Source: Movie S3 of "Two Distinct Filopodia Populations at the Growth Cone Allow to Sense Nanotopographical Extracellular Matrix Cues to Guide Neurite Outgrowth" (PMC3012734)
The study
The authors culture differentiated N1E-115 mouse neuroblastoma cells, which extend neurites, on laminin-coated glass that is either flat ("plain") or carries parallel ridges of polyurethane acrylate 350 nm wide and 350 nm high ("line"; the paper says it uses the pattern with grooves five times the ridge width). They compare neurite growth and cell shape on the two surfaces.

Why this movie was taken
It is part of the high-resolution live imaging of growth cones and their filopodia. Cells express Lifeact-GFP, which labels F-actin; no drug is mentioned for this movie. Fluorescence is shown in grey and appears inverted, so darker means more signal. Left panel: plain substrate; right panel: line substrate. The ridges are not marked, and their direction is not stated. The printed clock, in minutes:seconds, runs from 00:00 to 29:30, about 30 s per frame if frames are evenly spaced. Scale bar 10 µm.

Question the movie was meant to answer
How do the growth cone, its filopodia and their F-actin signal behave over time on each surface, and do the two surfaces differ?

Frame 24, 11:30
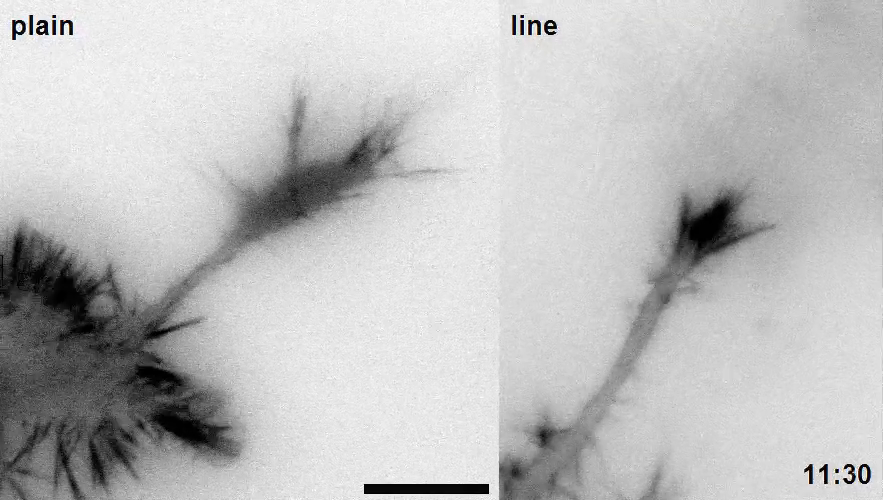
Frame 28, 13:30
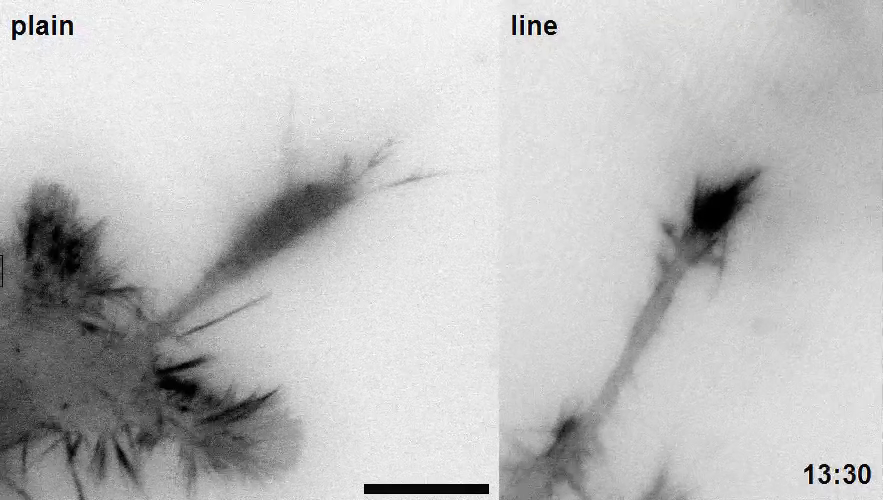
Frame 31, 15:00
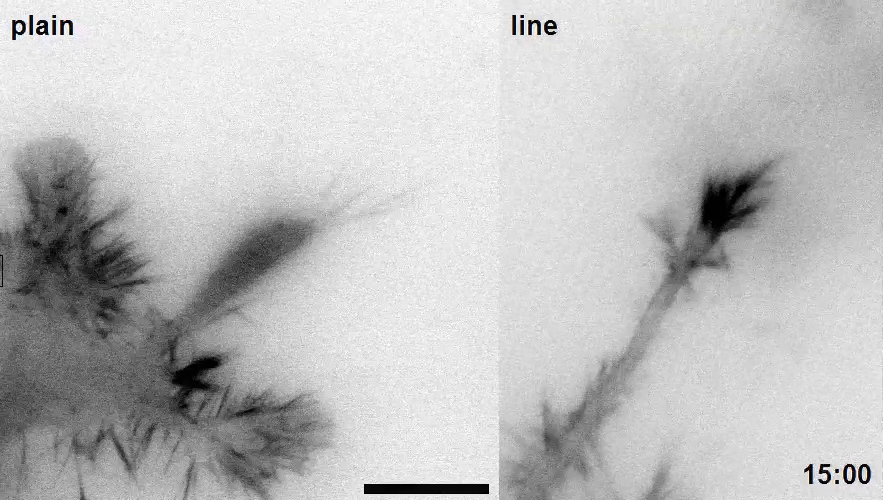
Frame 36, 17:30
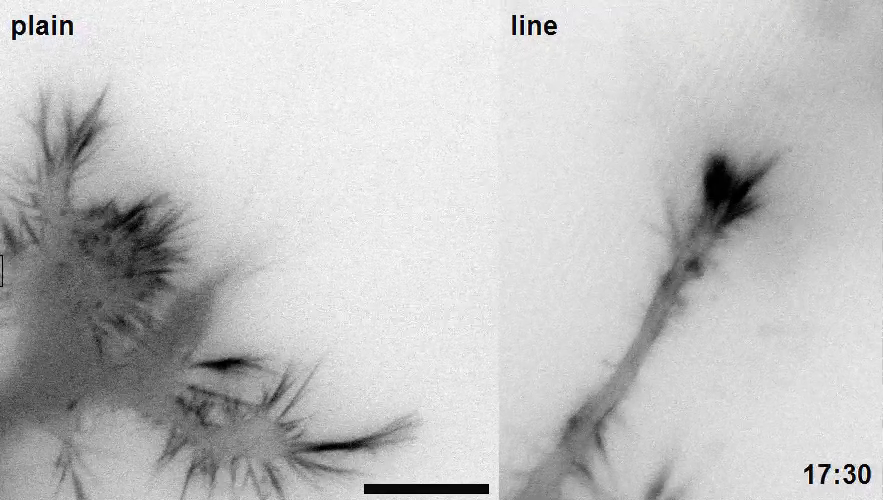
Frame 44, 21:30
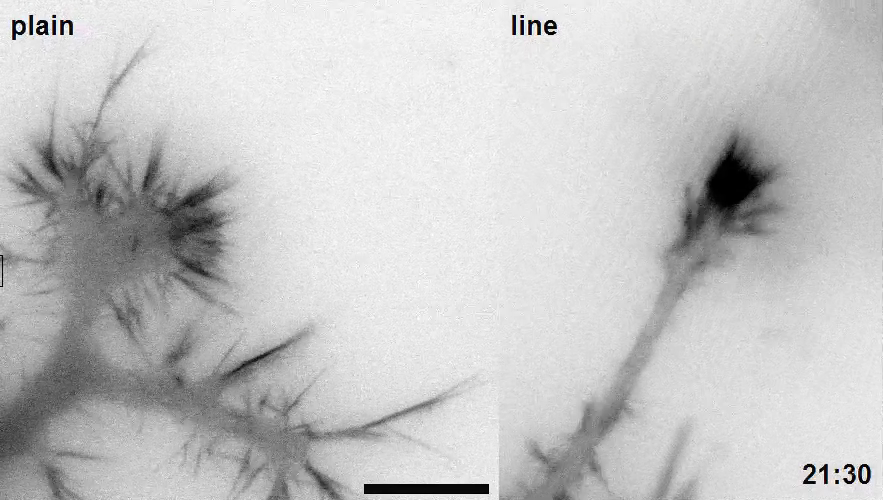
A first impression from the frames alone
Both lobes lose their smooth veils within about a minute, as the neurite makes its fastest retraction. Seen: at 15:00 both lobes carry a smooth pale rim. By 16:00 both are spiky, one dense bundle leads the lower lobe, and the neurite has made its largest jump back (about 4 µm in 15:00-15:30). The notes describe these changes singly, but three regions more than 10 µm apart change almost together. Inference: a cell-wide pulse, such as Rho activation, a calcium transient or a sudden tension change, could lower branched assembly and raise contraction together. The opposite causal order, with retraction altering membrane tension at the lobes, is also possible. One event may be coincidence.

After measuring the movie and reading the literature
Two cell lobes turn spiky as neurite retracts
In one nerve-like cell, two newly spreading lobes changed from smooth-edged to spiky over a few minutes around the time an old neurite took its fastest step back, but the changes were gradual and only loosely in step, and no link between them could be tested.

This rests on one event in one cell. No other movie opened (0 of 4) can test it, and no Rho, calcium or tension signal was recorded, so cause is untested.

On flat laminin the cell body spreads forward as new actin-rich lobes while an old neurite is pulled back in. The first reader proposed that both lobes lose their smooth veils within about a minute, together with the fastest retraction step, and suspected a cell-wide pulse.

The jump is real. The blunt tip moves back about 4.1 µm between 15:00 and 15:30 at three thresholds, against a median of about 1.6 µm per frame; a second method gives 3.8 µm. The retraction fibre seems to stay in place, so stage drift is unlikely. But retraction had been under way since about frame 21, and the next step is small.

Veil loss is real in both lobes but slower and less synchronous than stated. The lower lobe is scalloped by 14:00-15:00 and led by one bundle at 16:00-16:30. The upper lobe is smooth at 15:00, notched at 15:30, still tipped by pale veils at 16:00 and mostly spiky by 16:30. By eye both turn over around 15:30-16:30; by hull fill the upper midpoint comes 1.5-2 minutes after the lower lobe's drop.

Some measurements favour a shared change. Edge roughness rises in both lobes at the frame of the jump. Veil-scale area stops growing in both at frames 32-34, and visible footprint stops at 31-33, though the neurite's own withdrawal explains part of that. An earlier lower fan also lost its veil as faster retraction began. Others speak against a sharp pulse: both tips keep advancing, though the upper slows, frame differences show no isolated peak, and the first growth cone turned spiky without retracting. The jump is unlikely to be the cause, because the lower rim changed first. A crude null gives 6-11%, not valid for a coincidence picked after the fact.

The parts of the paper read, and Figs 3, 4 and S3, describe protrusion and retraction cycles; Fig. 4A shows a veiled cone turning spiky, with nothing on timing between lobes. Veil loss leaving filopodia is known at neuroblastoma cones, and somatic lamellipodia accompanied by neurite retraction are known in neurons. I judge this one loosely timed case of known behaviour, with a small chance of real coupling.

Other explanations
1. Cell-wide contractile pulse (Rho or calcium) lowering branched assembly: about 15%, untested. FOR: veil area stops growing in both lobes, upper front slows after frame 34, soma edge withdraws, neurite jumps. AGAINST: both tips still advance; veil loss takes minutes and is staggered; the soma edge at threshold 165 moved before the jump.

2. Membrane or cortical tension limit reached by spreading: about 15%, untested. FOR: footprint plateau. Tension as a long-range inhibitor of actin assembly is known in neutrophils (PMC4900667). AGAINST: a fast retraction should release membrane and favour veils; part of the plateau is the neurite's own withdrawal.

3. Retraction jump causes veil loss: about 4%. AGAINST: the lower rim was scalloped by frame 29, before the jump. The slow retraction before it is not excluded as an influence.

4. Artefact (drift, focus, display): about 4%. AGAINST: no repeated frames, no sign of a stage shift, shape change visible in consecutive frames. Neurite dimming could alter the jump slightly.

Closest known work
Nearest, opened in passages: PMC3705140. In NG108-15 neuroblastoma, growth cone collapses begin with lamellipodium degradation; in the retracting type persistent filopodia leave it spiky. Mean maximal retraction speed 4.2 µm/min, up to 9.6; the jump here, about 8 µm/min, lies inside that range. Left as new: in one cell, loosely timed veil loss in two lobes apart from the retracting neurite, with tips still advancing.

PMC13538037, passages: in cortical neurons Arp2/3 activity at the soma makes lamellipodia and actin waves that trigger myosin-II-dependent retraction of all neurites. Same: somatic spreading while a neurite retracts. Differs: cell type, slow oscillation; the passages read do not describe veil loss in several lobes.

PMC4900667, passages: membrane tension limits actin assembly in neutrophils. Mechanism lead only.

Search openings only: PMC3911915 and PMC3240471 (growth of one branch with withdrawal of others); PMC5741660 (actin waves and transient growth cone retraction).

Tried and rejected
Global-threshold masks followed out-of-focus haze and missed the spikes; replaced by locally normalised masks, hull fill and edge roughness. The lower-lobe masks are clipped or broken after frame 35 (lead stuck at the window edge), so later lower-lobe numbers are not used. Region-wise frame differences show no isolated spike at frame 32 in either lobe; they are raised over about 29-36, which speaks against a sharp pulse. Rim striation was lowest at frames 30-31 and rose afterwards in both lobes, but it was as high at 26-28 while veils were present, so it is not specific. Rim intensity spread is dominated by the lower bundle. Phase correlation was weak. No cross-correlation is claimed from one event.

